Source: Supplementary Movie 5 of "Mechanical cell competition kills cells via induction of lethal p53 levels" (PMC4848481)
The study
The authors grow MDCK (dog kidney epithelial) cells in culture, mix wild-type cells with cells silenced for the polarity gene scribble (scribKD, tetracycline-inducible shRNA), and film how the two populations interact.

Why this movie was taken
It is the same-type comparison for movies in which wild-type and scribKD colonies meet. Cells were plated sparsely so that separate colonies can be followed before and after contact. Left panel: unlabelled scribKD cells with GFP-labelled scribKD cells. Right panel: unlabelled wild-type (WT) cells with GFP-labelled WT cells. Grey is transmitted light, showing all cells; green is a nuclear GFP that only marks which population a cell belongs to. Black lines, where present, mark the initial point of contact between labelled and unlabelled cells. Live imaging with a 10x air objective; the printed clock (read as hours:minutes) runs from 00:00 to 23:50 over 144 frames, about 10 min apart. No scale bar is visible in the frames seen.

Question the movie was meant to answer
How do colonies of the same cell type behave before and after they touch, and what happens to the position of the contact line over time in each panel?

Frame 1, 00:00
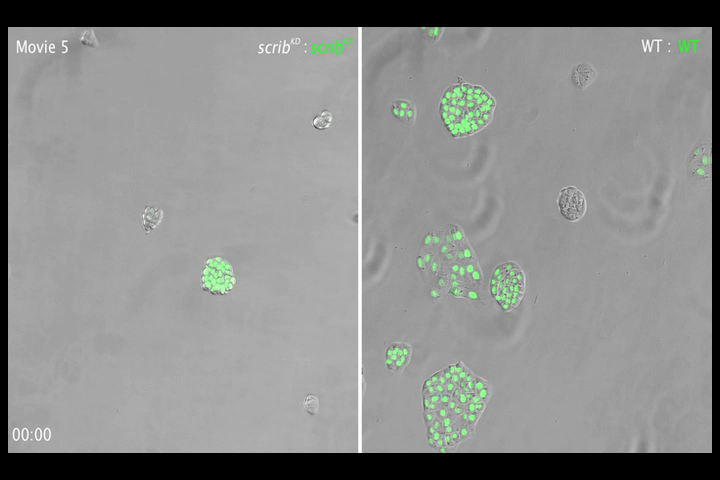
These MDCK cells are kidney epithelial cells that grow as cohesive islands: E-cadherin junctions bind neighbours together, integrin adhesions hold them to the substrate, and colonies enlarge as cells divide, flatten and crawl outward at the free edge. Scribble normally helps define the basolateral side of each cell. In other work on MDCK its loss weakens E-cadherin adhesion and makes cells spread over a larger area (PMC3511384), whereas captions of this study's companion films imply that scribKD cells carry more E-cadherin than wild type and die when crowded. Weak adhesion therefore cannot be assumed here. Each colony will meet only its own genotype, so if GFP is neutral, neither side should have an intrinsic advantage; a contact line that moves would have to reflect differences in colony size, density or spreading.

For now the colonies are separate, with no labelled-unlabelled contact in view. The scribKD cells sit in a few small, refractile clusters; the GFP-labelled one has tightly packed nuclei and a scalloped rim of bulging cells, suggesting poor spreading and perhaps some piling up. The WT colonies are mostly larger and flatter with smooth, continuous margins, as expected if junctions spread tension along the edge. WT density still varies: one colony has widely spaced nuclei in thin, spread cells, while its labelled neighbour is compact. The starting sizes differ between panels, so seeding as well as genotype could contribute.

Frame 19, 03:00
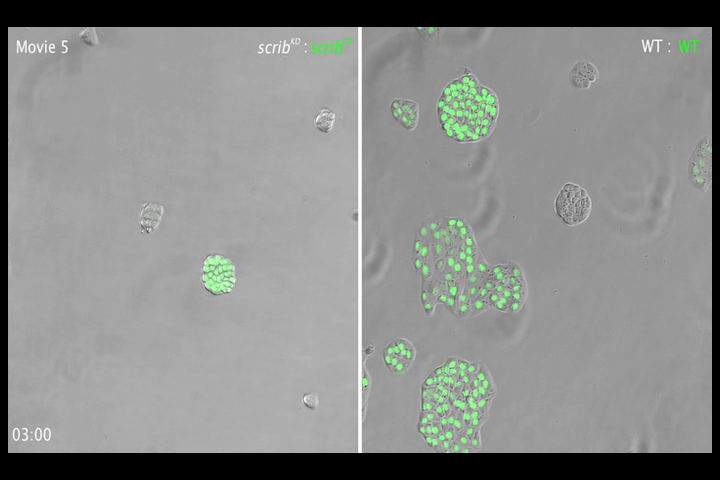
The WT cells have fused two GFP-labelled islands, which is what cohesive epithelia do when free edges meet. The edges touch by 00:30, and the narrow bridge then broadens over the next two hours into a continuous sheet. Cells of the compact island extend into the bridge and their nuclei move apart, so the density difference noted at the start is partly evening out. New cadherin junctions probably couple the two islands mechanically, while cells flatten and crawl into the space between them; junction formation itself cannot be seen here. Because both partners carry GFP, this merger shows WT cells can join but does not test the labelled-unlabelled boundary.

The WT colonies that stay isolated also grow quickly: the upper labelled colony gains about a third in area with roughly ten more nuclei, and the central unlabelled colony gains nearly half, so division and spreading already act together. The scribKD clusters stay separate and compact; the labelled one gains only about a tenth, though its largest unlabelled neighbour gains about a third as it elongates. Slow spreading is a plausible reason for the labelled cluster's lag, though small size may also contribute.

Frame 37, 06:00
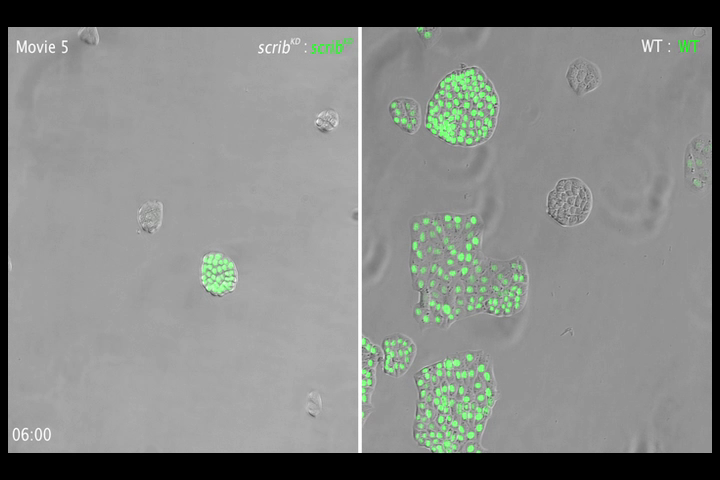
The WT cells are still in the growth and spreading phase that precedes clear labelled-unlabelled contact. The upper labelled colony expands by about 40% toward its small labelled neighbour, nearly closing the gap. Its visible nuclei rise from about 50 to more than 75, most steeply between 04:00 and 05:00, when they go from about 53 to 70 and crowd along part of its margin. The rise lasts and the new nuclei are small, so a partly synchronous wave of division is the likeliest cause, although overlapping nuclei or nuclei coming into focus may add to it.

The central unlabelled WT colony also widens by nearly half, and its cells become easier to distinguish, consistent with flattening. A small labelled island and the labelled sheet at the edge of the field touch through a thin strand by about 05:00, and the strand thickens over the next hour. The fused WT sheet stays joined and straightens its outer edges, perhaps through actomyosin tension between anchored corners. Its inward notch sharpens instead of filling, so edge contraction is not simply rounding the sheet.

The scribKD clusters grow slowly, each gaining little more than a tenth; the labelled one elongates slightly. Limited spreading or proliferation could explain this, but small starting size remains a confounder. Neither panel yet tests the boundary between populations.

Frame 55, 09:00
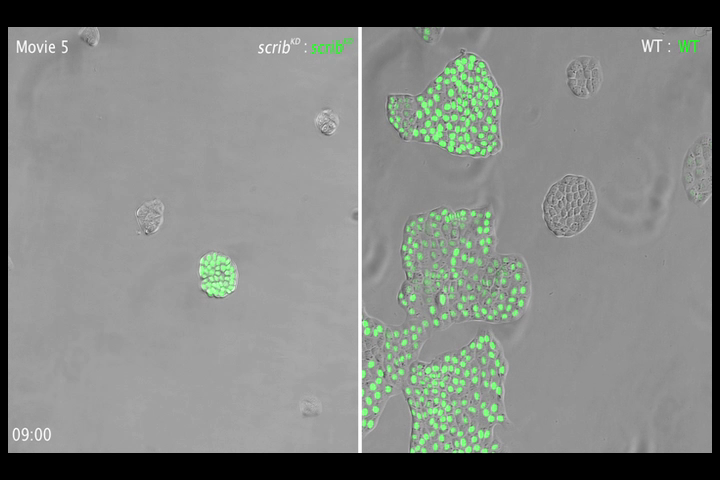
The WT islands are now linking into one larger epithelium through a series of like-with-like mergers. By 07:00 the small labelled island has sealed broadly onto the sheet beside it, and a corner cell of the fused colony, extending a thin protrusion since about 06:30, has bridged to it by 07:20. Nuclei then enter the bridge, so it becomes a multicellular strand; the lower sheet joins by 09:00. The upper colony tapers toward its small neighbour, touches it around 07:40 and shares a full seam by about 08:10, producing a teardrop outline. The small neighbour's cells multiply but keep dimmer GFP, so label strength marks lineage here rather than behaviour. Crawling leader-like cells probably make first contact, with new cadherin junctions then transmitting pull into followers.

The fused sheet's straight flank bulges outward from about 07:30, so any edge tension was not holding it fixed. The central unlabelled colony gains nearly half again in area, still with no labelled partner, but by 08:00 a patch of GFP-negative cells lies against labelled cells at the edge of the field; these may be unlabelled cells already in contact.

The scribKD clusters remain separate and grow slowly, the labelled one by about a tenth and its largest unlabelled neighbour by about a fifth. A smaller unlabelled cluster stays a compact ball whose cells bulge and shift without spreading.

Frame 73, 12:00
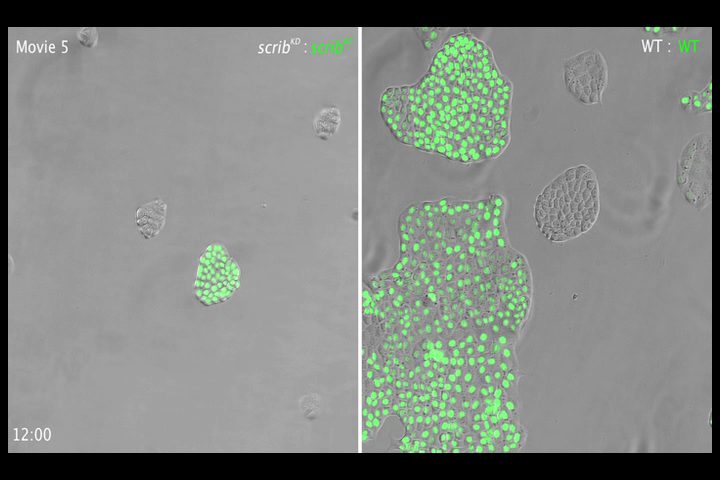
The WT cells finish sealing their labelled islands into one continuous epithelium. The cleft between the upper and lower sheets narrows from its inner end while cells at its outer mouth reach across and meet around 10:30, trapping a small hole that closes between 11:00 and 11:30. Opposed edges probably crawl together and zip up new cadherin junctions; an actomyosin purse string could help close the last hole, but actin is not visible. Small nuclei crowd along the bulging flank after 10:30, perhaps from local division or compaction.

The central unlabelled WT colony widens toward this sheet and loses its oval outline, yet a gap remains, so it does not yet offer a labelled-unlabelled boundary. The GFP-negative cells at the edge of the field stay sealed against labelled ones, but with so few in view they cannot show whether that border moves.

The labelled scribKD colony now lengthens and gains about 40% in area, and its nuclei separate. Its cells are therefore probably flattening, so scribble loss does not abolish spreading, and its slower earlier growth may partly reflect small size or slow attachment. Its largest unlabelled neighbour barely grows.

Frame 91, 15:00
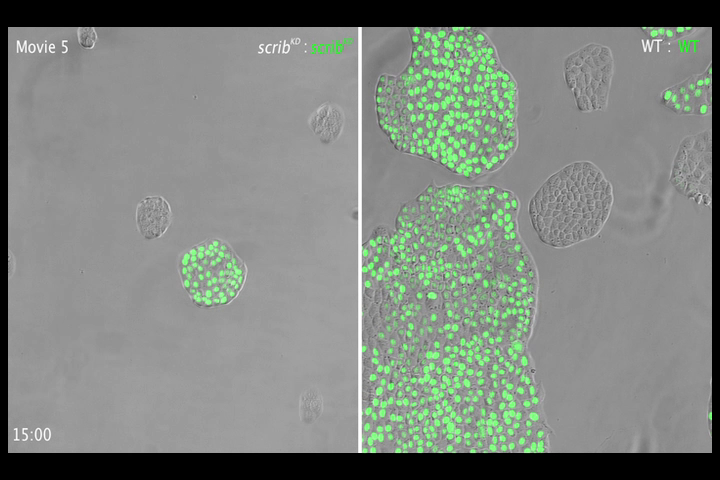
The WT epithelia are now closing on each other across the remaining free substrate. The upper labelled colony advances toward the sheet below, leaving only a thin gap by 15:00, while the central unlabelled colony widens until it almost touches the sheet's upper corner. Its cells look smaller and more numerous as its area grows, so division probably adds to crawling. In the sheet, the recess above the bulging flank fills by about 13:30 as the edge advances, and nuclei become denser within it; proliferation probably outpaces spreading locally. At the edge of the field, the GFP-negative patch persists as well-outlined cells with no detectable label; they are probably unlabelled neighbours already in contact, although loss of expression is possible.

The labelled scribKD colony rounds and gains about 60% in area, with its fastest growth in this interval after 14:00, when nuclei disperse and a thin nucleus-free rim appears, consistent with flattening and lamellar extension. Its unlabelled neighbour also flattens, gaining about a third, and their gap shrinks. These cells can spread, then, but later than WT.

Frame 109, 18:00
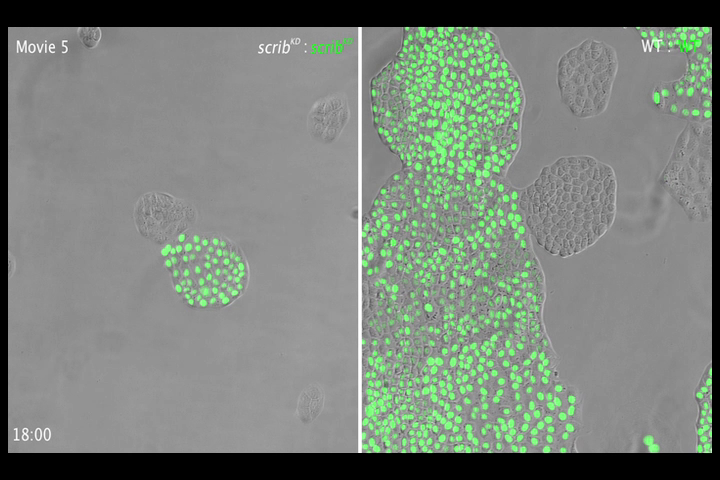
Both genotypes now make clear labelled-unlabelled contacts. Among the scribKD cells, the unlabelled colony flattens and sends a thin edge toward its labelled neighbour from about 15:30; the edges meet around 17:00-17:30. The labelled colony then draws out a corner lined with nuclei, so whole cells, not just lamellae, move to the interface. Scribble loss therefore does not prevent approach or contact, though adhesion strength cannot be judged here. At 17:50 the nuclear GFP of one mid-colony cell spreads through the cell, as happens when the nuclear envelope breaks down at mitosis, so proliferation probably accompanies the spreading.

The central unlabelled WT colony reaches the sheet's upper corner around 16:00, then tapers into that contact, probably through protrusion and pull on new junctions. The two labelled colonies above and below touch around 16:30 and widen their bridge into a continuous neck, while cells at the sheet's lower margin advance in a lobe. Labelled cells therefore keep moving where substrate is free.

Both contacts are too recent and narrow to show whether either population displaces the other; these positions are the baseline.

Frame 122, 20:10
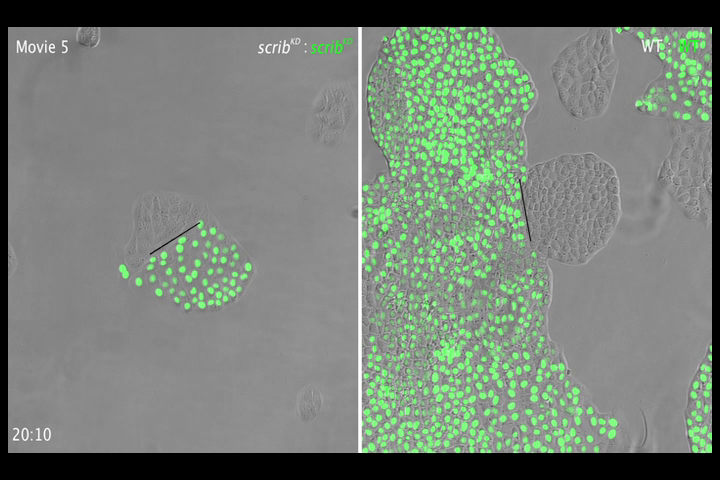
Both same-type contacts are broadening into stable interfaces, with little net displacement so far. The reference lines appear at 18:10, and through 20:10 the front labelled nuclei in each panel stay within about a cell width of them, as expected if neither side is intrinsically disadvantaged. Two hours is still short.

The scribKD cells convert a narrow touch into a long shared edge. The unlabelled colony flattens into a trapezoid, while labelled nuclei spread apart along the boundary. The cell whose GFP had turned diffuse at 17:50 now shows two daughter nuclei by 18:20, so it was dividing. From about 19:00, labelled corner cells extend past the end of the contact onto open substrate. The outermost carries a closely apposed pair of nuclei that has travelled together for hours, so a binucleate cell or persistent sisters are likelier than a fresh division. Scribble-deficient cells thus keep spreading where space is free while their shared boundary holds.

The WT colonies zip together at both ends of the contact, drawing the unlabelled colony's lower edge into a cusp, probably through junction growth and pull on adhesions. The labelled lower lobe meanwhile advances strongly over free substrate, so the stationary boundary does not mean the sheet has stopped migrating: contact probably restrains movement locally.

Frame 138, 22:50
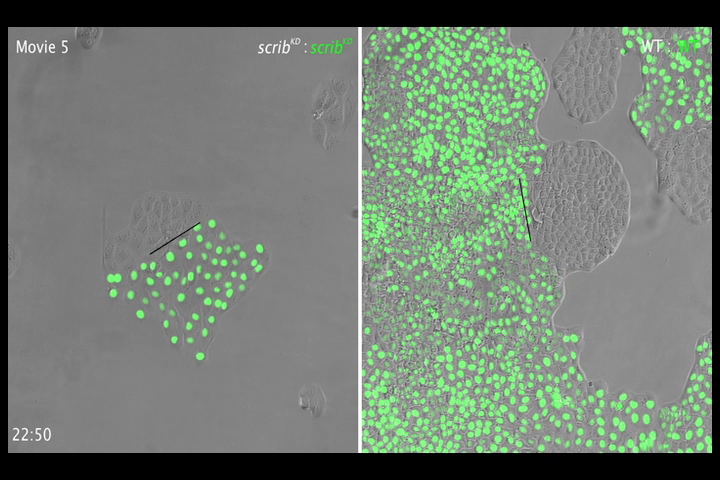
Both same-type interfaces hold to within about a cell width or two for more than four and a half hours after being marked, while free edges keep moving, so GFP probably confers no strong advantage. In scribKD, labelled nuclei remain beside the upper part of the line and slip back by less than a cell width at its lower end, while the colony draws out into a kite shape. A first cell steps out of the rounded far margin from about 20:20; around 21:30 its neighbour overtakes it and advances over bare substrate with nuclei strung behind, as if protrusion and junctional pull draw followers along. The lead can therefore pass between scribKD cells. The corner cells beyond the contact advance until about 21:40, then pull back slightly, so that extension is reversible. The unlabelled partner thins and spreads sideways, not across the boundary.

In WT, the labelled front creeps forward along the whole line: front nuclei that lay about a cell width behind it are on or just past it by 22:50, and the upper labelled cells swing further around its end, lengthening the interface. Part of this only brings nuclei closer to the junction, which itself shifts by about a cell width or less. The lower lobe meets another labelled colony around 21:20-21:30, leaving a shrinking bay. Resistance from touching neighbours probably slows the boundary, whereas free edges still advance.

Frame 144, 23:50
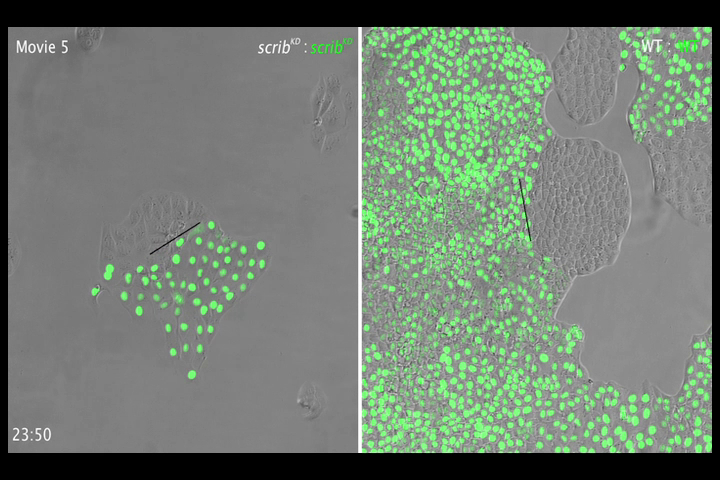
Both same-type boundaries still lie within about a cell width or two of their marks more than five and a half hours later. Labelled scribKD nuclei remain beside the upper part of the line and slightly farther behind its lower end; labelled WT nuclei sit on or past their line along its length, about a cell width at most, with no clear further advance this hour. The small shifts run in opposite directions in the two panels, so GFP looks close to neutral. With one small scribKD colony and a short follow-up, a slow bias cannot be excluded.

The scribKD cells divide as they spread. One mid-colony cell's GFP disperses at 23:20, resolves into two foci by 23:30 and two daughter nuclei by 23:50; a second follows from 23:40, a cell at the free margin disperses its GFP from 23:30, and one in the front row does so at 23:50. At free edges the apex cell advances with its file of followers, sharpening the kite. One refractile corner cell lunges outward between 23:40 and 23:50, its nuclear signal becoming small and irregular, which could mean detachment or death.

The labelled WT flank just below the contact pulls straight, probably under tension between adhesive corners. At the corner below it, one cell retracts its thin edge as GFP fills it at 23:40 and rounds up at 23:50, consistent with entry into mitosis, though death is possible.

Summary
MDCK colonies grow by dividing, flattening and crawling at free edges, and presumably join through cadherin junctions when edges meet. The WT colonies spread from the start: two labelled islands touched by 00:30, and further mergers and hole closure (11:00-11:30) built one large labelled sheet by 12:00. The central unlabelled WT colony tripled in area in nine hours, its cells becoming more numerous, and met that sheet around 16:00. The scribKD clusters grew more slowly, the labelled one by about 40% and its main unlabelled neighbour by about 80% over the same nine hours. The labelled colony then expanded at an accelerating rate, fastest after about 19:00, its nuclei separating as its cells flattened; it met its unlabelled neighbour around 17:00-17:30. From the lines' appearance at 18:10 to 23:50, both interfaces broadened but moved little. Cells at free edges kept advancing: the scribKD colony drew out into a kite and the WT sheet sent out a lower lobe. Contact therefore probably restrains movement locally, while the cells themselves remain motile.

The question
Before contact, same-type colonies enlarge and approach over free substrate, WT fast from the start and scribKD later. After contact they stay joined and lengthen their shared edge. Neither boundary is perfectly still. Labelled WT nuclei go from about one cell width behind the line to on or just past it, about a cell width at most and further around its upper end, with the junction itself shifting about a cell width or less. Labelled scribKD nuclei stay beside the line, slipping back slightly at one end. These opposite, small shifts contrast with the study's WT-scribKD film (Supplementary Movie 4), where WT cells cross the contact mark by roughly four cell widths in a similar time. The movie therefore answers clearly that large displacement does not occur between like cells within about five and a half hours. It answers only partly whether this is general: each panel marks one contact, the scribKD colonies are small, and slow drift could be missed. As a control, it supports GFP being close to neutral.

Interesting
First, scribKD colonies spread late. Between 15:00 and 23:50 the field covered by the labelled colony's nuclei grew roughly four- to fivefold while visible nuclei rose only by about a third, from roughly 54 to 72, so flattening dominates; I am fairly sure. Division still occurs: several cells disperse and re-form nuclear GFP, at 17:50 and in the last half hour. Slow attachment, crowding history or incomplete knockdown could explain the delay. Size-matched colonies, with and without tetracycline, would separate these.

Second, leadership changes hands at the kite's apex. One scribKD cell steps out from about 20:20, and a neighbour overtakes it around 21:30 and leads a file of followers. The handover is clear; leader-follower pulling is a guess. Traction imaging, E-cadherin and actin reporters, or laser ablation of the apex cell would test it.

Third, the WT sheet contains patches of dim nuclei and of GFP-negative cells beside bright ones. At least one dim patch descends from a small, dim labelled island that merged around 07:40, so variable GFP between lineages explains some of this. The GFP-negative patch at the edge of the field is probably unlabelled cells mixed in; I am unsure. A second nuclear marker in all cells, division tracking and confocal sections would distinguish these and show whether crowding affects boundary movement.

